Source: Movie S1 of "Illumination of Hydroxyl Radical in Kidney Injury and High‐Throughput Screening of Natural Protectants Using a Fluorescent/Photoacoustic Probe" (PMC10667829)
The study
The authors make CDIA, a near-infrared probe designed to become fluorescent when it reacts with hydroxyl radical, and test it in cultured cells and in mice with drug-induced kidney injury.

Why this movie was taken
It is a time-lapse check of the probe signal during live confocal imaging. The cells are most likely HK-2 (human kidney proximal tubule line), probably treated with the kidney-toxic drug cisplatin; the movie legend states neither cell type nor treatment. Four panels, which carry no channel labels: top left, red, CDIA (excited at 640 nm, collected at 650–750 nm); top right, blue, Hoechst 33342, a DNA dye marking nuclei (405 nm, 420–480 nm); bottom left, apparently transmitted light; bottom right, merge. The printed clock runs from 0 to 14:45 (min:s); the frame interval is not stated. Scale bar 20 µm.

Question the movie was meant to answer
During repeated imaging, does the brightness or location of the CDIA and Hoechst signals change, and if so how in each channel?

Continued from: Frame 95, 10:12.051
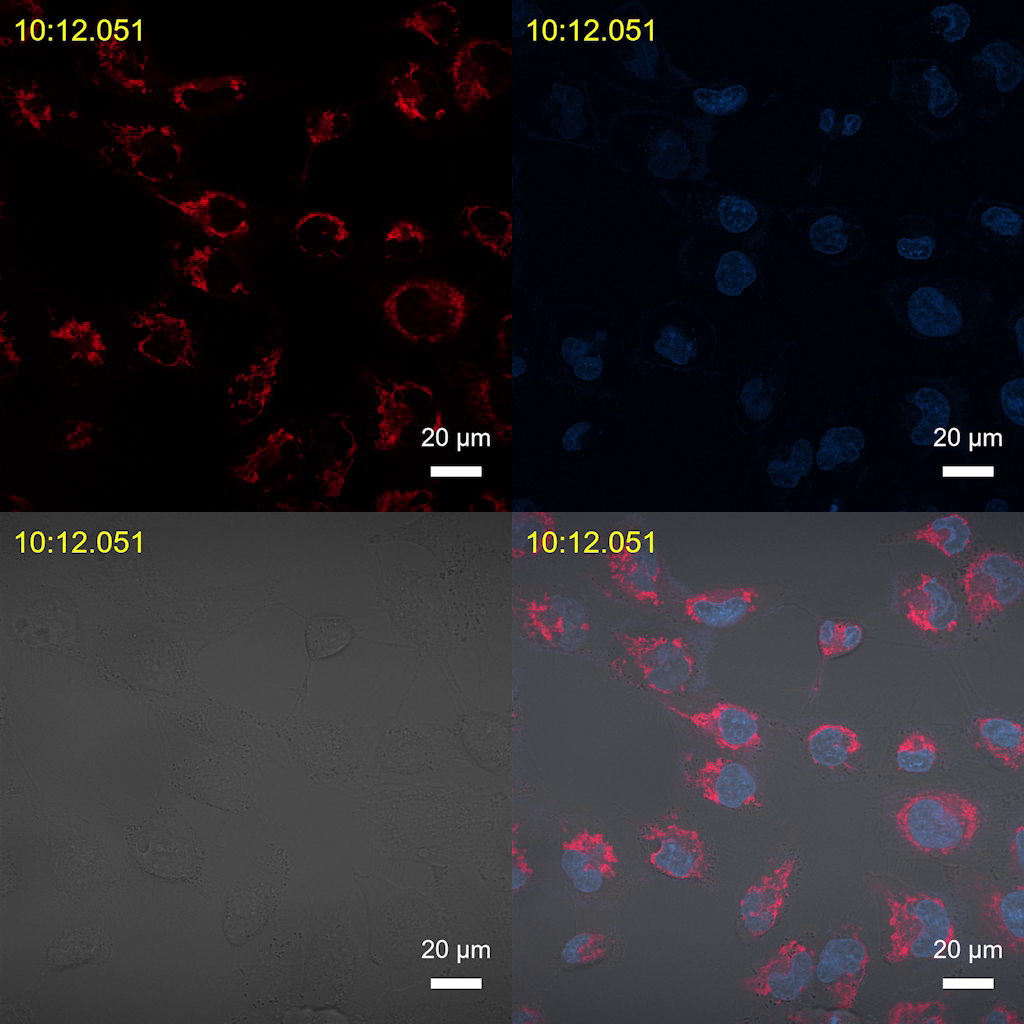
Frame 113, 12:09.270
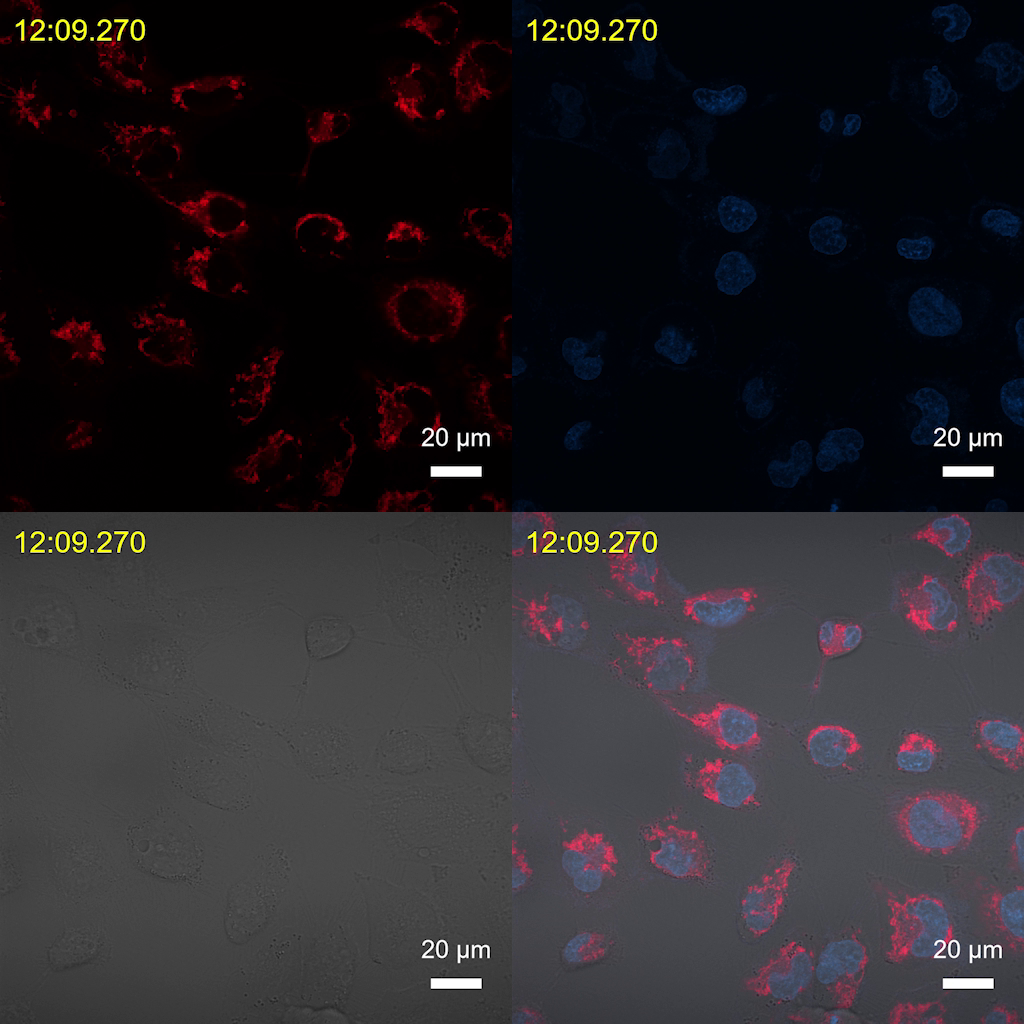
The cell with the irregular nucleus loses its thread pattern again. Its CDIA network is still distinct at 11:43, but by 11:56 the flank that blurred before has become a diffuse haze, and it remains so at 12:09. The neighbour above, with the round nucleus, keeps its recovered clumps, so the two cells are no longer changing together.

If the threads are mitochondria, a second depolarisation could release product locally; organelles tilting or shifting out of focus remain possible, and the late onset leaves reversibility untested. Other cells turn hazy without any sudden step. In the cell just above the pair, and in one beside the small tethered cell, diffuse CDIA builds between the threads and next to the nucleus, and total signal is 25–40% above the start. This slow course fits gradual product accumulation or leakage better than brief flickers.

The small cell has about twice its starting CDIA, spread through its body, and its tether brightens in parallel. The tether therefore probably reflects product filling the whole cell more than a few organelles entering it. Hoechst stays nuclear and dims further, consistent with bleaching. The contracting cells are more compact, with fibres marking their former edges.

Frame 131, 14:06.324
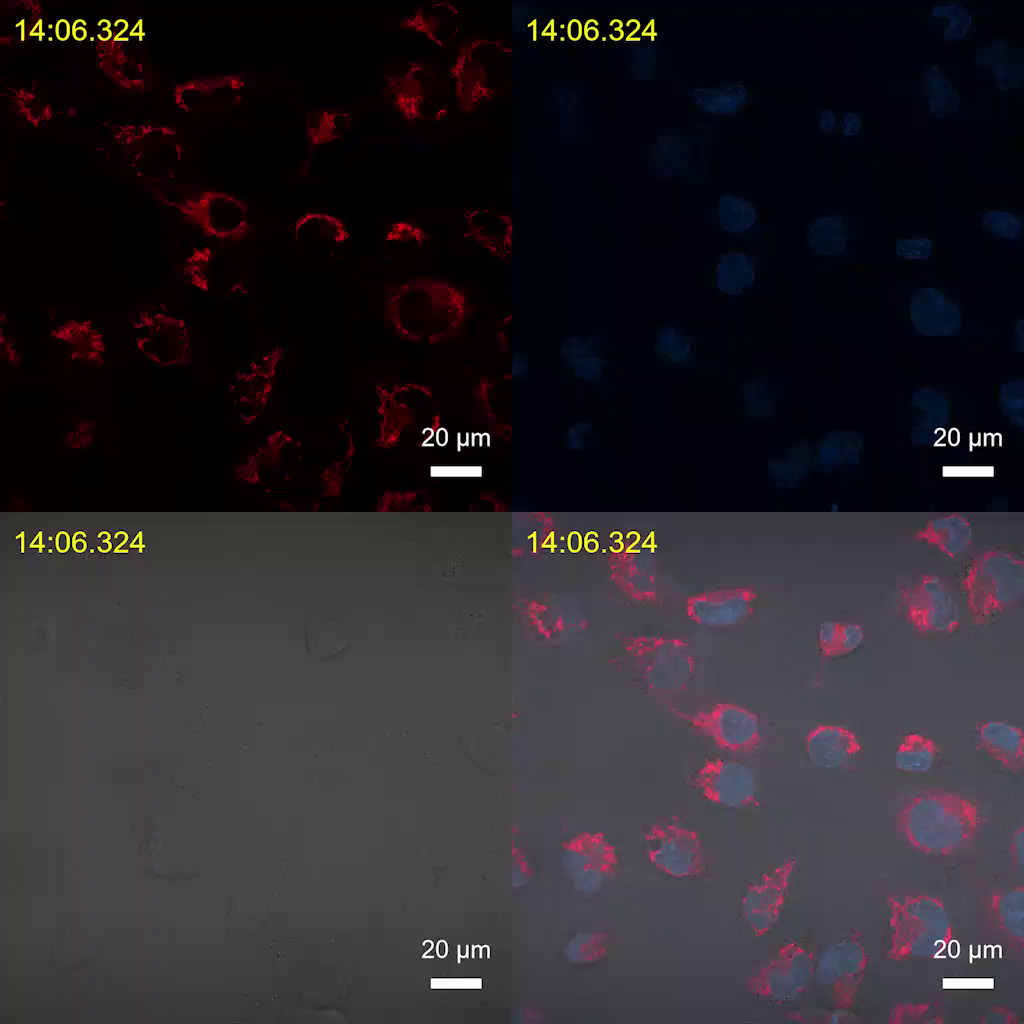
The cells still hold most CDIA product on perinuclear networks with nuclei darker than the cytoplasm. Fourteen minutes of scanning has produced no sudden field-wide burst, but total CDIA signal has crept up by about 14%, mostly as diffuse signal, and very unevenly between cells. The cell with the irregular nucleus shows a clearer ring around its nucleus, with less haze inside it and the vacuole still dark. Its second loss of pattern has therefore probably reversed at least partly, though this low-detail frame is a weak test. Its round-nucleus neighbour keeps its bright cap. The cell above that pair, the upper-left cell and the cell beside the small tethered one all stay hazy, so in these the change looks sustained.

The elongated cell that had a tapered end is now a compact oval, shortened from about 30 µm to 21 µm by 13:53 and ringed by short fibres. It has partly rounded while staying attached, as stressed adherent cells can, but without blebs or fragments.

Hoechst remains nuclear and had lost more than half its signal by 13:53, most likely by bleaching. The sharper dimming and softened chromatin at 14:06 coincide with lost detail in every panel, so they reflect compression and not sudden DNA change. The small cell's tether fades for the same reason; its two nuclear bodies remain separate.

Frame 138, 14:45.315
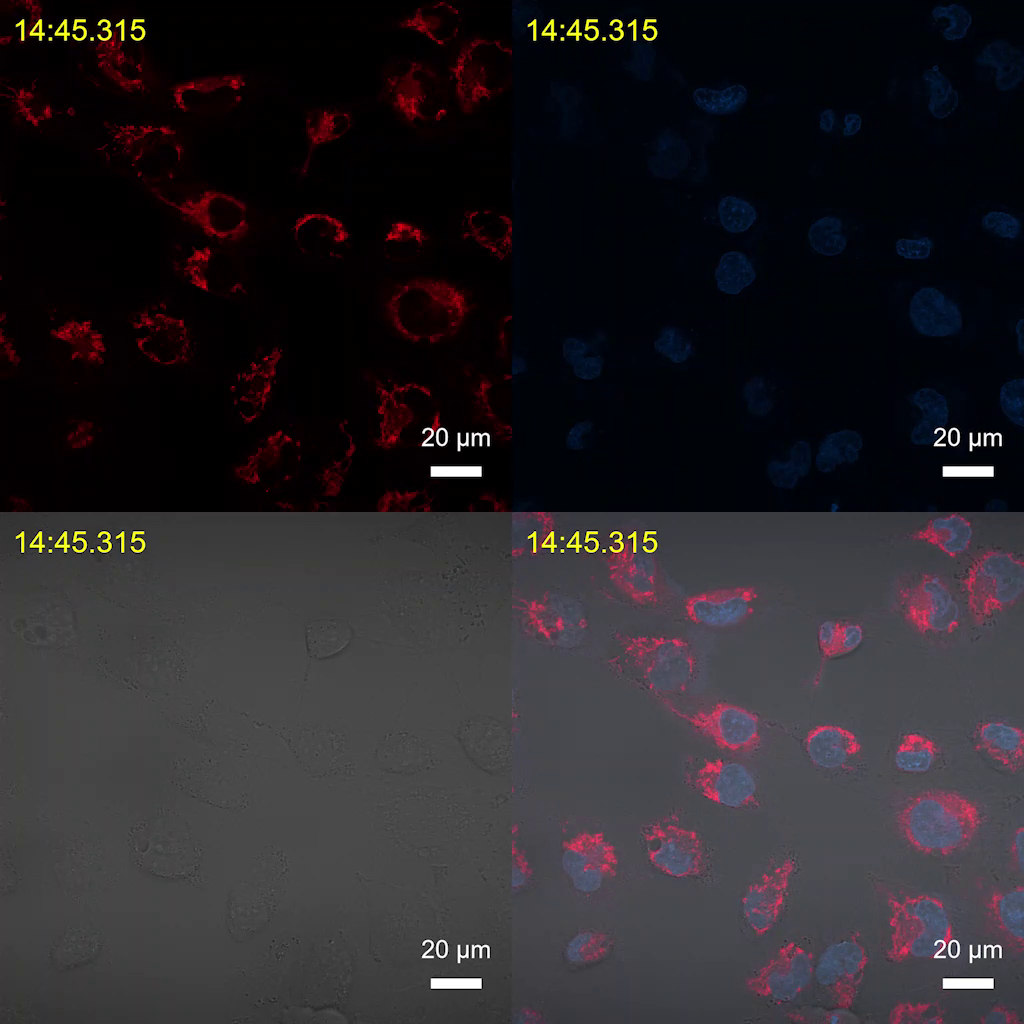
The cells end the movie with CDIA product still mainly on perinuclear networks and nuclei darker than the cytoplasm, but not unchanged. Whole-field signal is modestly higher, the small tethered cell has more than doubled, several cells have gained 30–50%, and the irregular-nucleus and compact cells end about 20–30% lower. Repeated scanning has therefore not bleached CDIA strongly, although slow gain could be hiding slow loss, and product has become more diffuse in several cells.

The cell with the irregular nucleus now shows distinct clumps and threads, so its second loss of pattern did reverse at least in part; a brief potential change and a focus shift remain equally open. Its CDIA-free space matches the round outline present in transmitted light since the start, which supports a real vacuole that excludes the product. The round-nucleus neighbour keeps its cap, while the cell above that pair, the upper-left cell and the cell beside the small tethered one stay hazy.

Hoechst remains nuclear, and some chromatin detail returns along with the cell outlines, so the abrupt softening at 14:06 was compression. The cumulative loss, about 60%, is substantial bleaching. The contracted cells remain attached by fibres. The small cell's CDIA-bearing tether is visible again and its two nuclear bodies stay separate, with no visible fragmentation.

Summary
These adherent cells, probably HK-2 tubule cells, already contain oxidised CDIA at 00:00. Its product labels granular, thread-like perinuclear networks, probably mitochondria, and leaves the nuclei dark, while Hoechst marks the DNA. Hydroxyl radical reacts close to where it forms, but the fluorescent product can move and bind elsewhere, so the pattern does not by itself map radical production.

Over nearly 15 minutes most cells retain the product, but individual cells abruptly lose thread detail to haze. A compact cell does so from about 03:40 and recovers by 06:17; a cell near the lower edge blurs at about 05:25; three more follow at 07:10–07:36. Of these three, the round-nucleus cell recovers well by 10:00, the irregular-nucleus cell recovers partly, blurs again at 11:56 and regains threads by the end, and the upper-left cell stays hazy. Transient depolarisation or focus shifts could explain this. Other cells gain diffuse signal slowly.

Several cells also contract, leaving retraction fibres; one shortens from about 30 to 21 µm. No cell visibly blebs, fragments or detaches. Hoechst stays nuclear but fades progressively, most likely by bleaching. Drug injury cannot be judged without an untreated control.

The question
Both channels change. Hoechst keeps its nuclear location but loses about 15% of its signal by 01:57, over a third by 06:17 and about 60% by 14:45, by similar fractions across nuclei. CDIA does not bleach visibly: its whole-field signal rises by about 14%, mostly as diffuse signal, and stays mainly perinuclear and outside nuclei. The average hides large differences, from a 20–30% loss in the irregular-nucleus and compact cells to a doubling in the small tethered cell. The rise could be new oxidation, product spreading from organelles, or cells thickening as they contract. In the paper's second movie, of cisplatin-treated cells given CDIA in nanoparticles, perinuclear CDIA signal also builds up over minutes, so continued signal gain is plausible. A net rise does not prove photostability, because gain could hide bleaching. Intensities come from compressed video with two low-detail moments (04:20, 14:06), and no unscanned control isolates the effect of light.

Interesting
First, CDIA networks become hazy one cell at a time and sometimes recover within two to three minutes. This could be mitochondrial depolarisation with product release and recapture; in myotubes, illumination of the cationic dye TMRM causes such cycles of efflux and re-uptake (PMC4244163). Confidence is high that the pattern changes, low for the cause. A potential dye with a separate mitochondrial marker, imaged in z-stacks with and without an uncoupler and at several light doses, would separate this from focus shifts.

Second, several cells contract during imaging, and some nuclear outlines become smaller. Drug injury, light stress or poor imaging conditions could each cause this; near-UV light harms other mammalian cells at lower doses than red light (PMC12738901). Confidence is high for the contraction, low for its cause. Unscanned and untreated fields followed in transmitted light would test it.

Third, the small cell with two nuclear bodies keeps its shape while CDIA more than doubles in its body and brightens its tether. It could be producing more radical, releasing product into its cytosol, or taking up more probe. Confidence is high for the brightening, low for the cell's state. Longer z-stack imaging with membrane, tubulin and caspase reporters would help. The irregular-nucleus cell also carries a CDIA-free compartment about 5 µm across from the start, probably a vacuole; dextran uptake and a lysosomal marker would show its origin.

